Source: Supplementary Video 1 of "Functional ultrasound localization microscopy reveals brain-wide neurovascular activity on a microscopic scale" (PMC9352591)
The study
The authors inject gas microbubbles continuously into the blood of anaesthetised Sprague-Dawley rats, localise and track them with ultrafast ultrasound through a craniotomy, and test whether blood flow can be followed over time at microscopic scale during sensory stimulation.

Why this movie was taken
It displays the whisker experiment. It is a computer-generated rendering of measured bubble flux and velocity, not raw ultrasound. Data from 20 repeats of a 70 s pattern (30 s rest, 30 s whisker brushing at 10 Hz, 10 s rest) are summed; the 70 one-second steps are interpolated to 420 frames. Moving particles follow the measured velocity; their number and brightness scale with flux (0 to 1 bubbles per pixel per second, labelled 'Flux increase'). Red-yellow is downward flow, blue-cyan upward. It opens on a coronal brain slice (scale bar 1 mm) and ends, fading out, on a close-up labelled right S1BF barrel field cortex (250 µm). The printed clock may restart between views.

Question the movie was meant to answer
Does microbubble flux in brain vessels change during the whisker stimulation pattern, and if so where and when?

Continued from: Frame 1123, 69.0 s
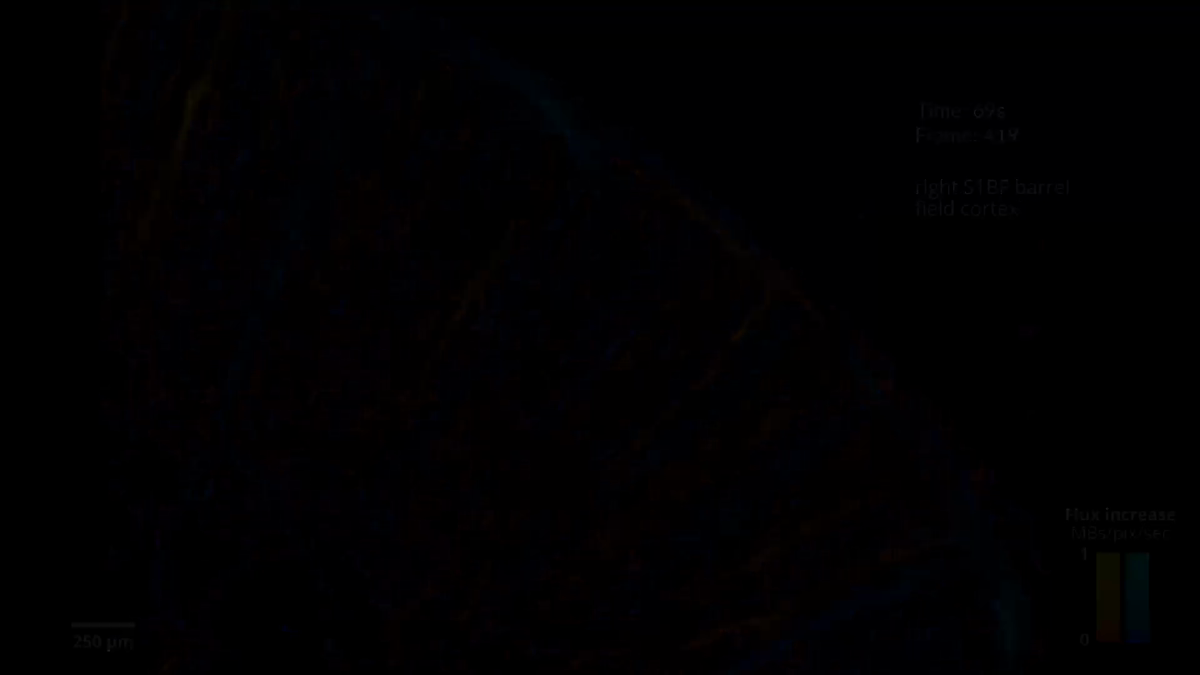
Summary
Cortical blood enters through surface arteries, dives along penetrating arterioles, crosses capillaries and returns through ascending venules. Microbubbles travel with it, so their flux reports local supply. During rest, flux shifted between individual vessels without a sustained regional rise. Around brushing onset at clock 30 s, right barrel-field arterioles and intervening venules strengthened, nearly doubling the field's signal by 34 s, while the left barrel field barely changed. The medial surface vein rose with them. Active neurons and neighbouring cells probably relaxed arteriolar smooth muscle, though the movie shows neither activity nor diameter.

The increase persisted unevenly, concentrating around a surface feeder and its most medial arteriole, which stayed strong at 53 s. Flux fell from about 54 s through the end of brushing at 60 s, and by 64 to 66 s the central arterioles, venules and surface vein lay within their resting range, before the final fade. Each moment pools about five seconds of counts, so part of both the early rise and the early fall is blur. The close-up replays the same recording, so it adds detail but no independent confirmation.

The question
Yes: microbubble flux changes with brushing, chiefly in the right barrel cortex and its draining surface vein, and more weakly deep on the right. It rises around 30 s, persists unevenly through much of stimulation and is back in the resting range within about five seconds of its end. The slice view at 8.9 to 26.2 s shows the rise and decline; the close-up at 51.0 to 68.4 s shows which vessels participate. The correlation map at 34.8 s gives the clearest location, with a strong right cluster, no left counterpart and a weaker deep right one. The movie answers where clearly but when only partly, because five-second pooling and sparse bubbles blur onset, vessel order and recovery; the rise even appears to begin before the mark.

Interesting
1. A deep right region, probably VPM, the thalamic relay, carried about 1.7 times its resting signal during brushing and fell back, against much less change on the left; it is also a patchy correlated cluster. I am fairly confident of the rise, moderately of its identity, though whisker stimulation activates VPM in rat fMRI (PMC9075615). Atlas registration, right-whisker brushing and thalamic recording would test it.

2. Central arterioles lost flux from about 54 s, and sister branches differed. Much of this resembles the blurred rise before onset; the excess could be neuronal adaptation, branch-specific tone or bubble noise, and my confidence in it is low. Unsmoothed single trials, longer and shorter brushing, and two-photon arteriole diameters with neuronal calcium imaging would separate these.

3. The medial surface vein nearly doubled with brushing and recovered, and a short venule beside the strongest arteriole drains into it. The ascending venule at the medial border also doubled on average but followed the stimulus loosely, its deep branches correlating better than its trunk, which may mix blood from active and inactive tissue. I am confident of the vein, less of the trunk. Three-dimensional vessel tracing and moving the activated whisker would test it.

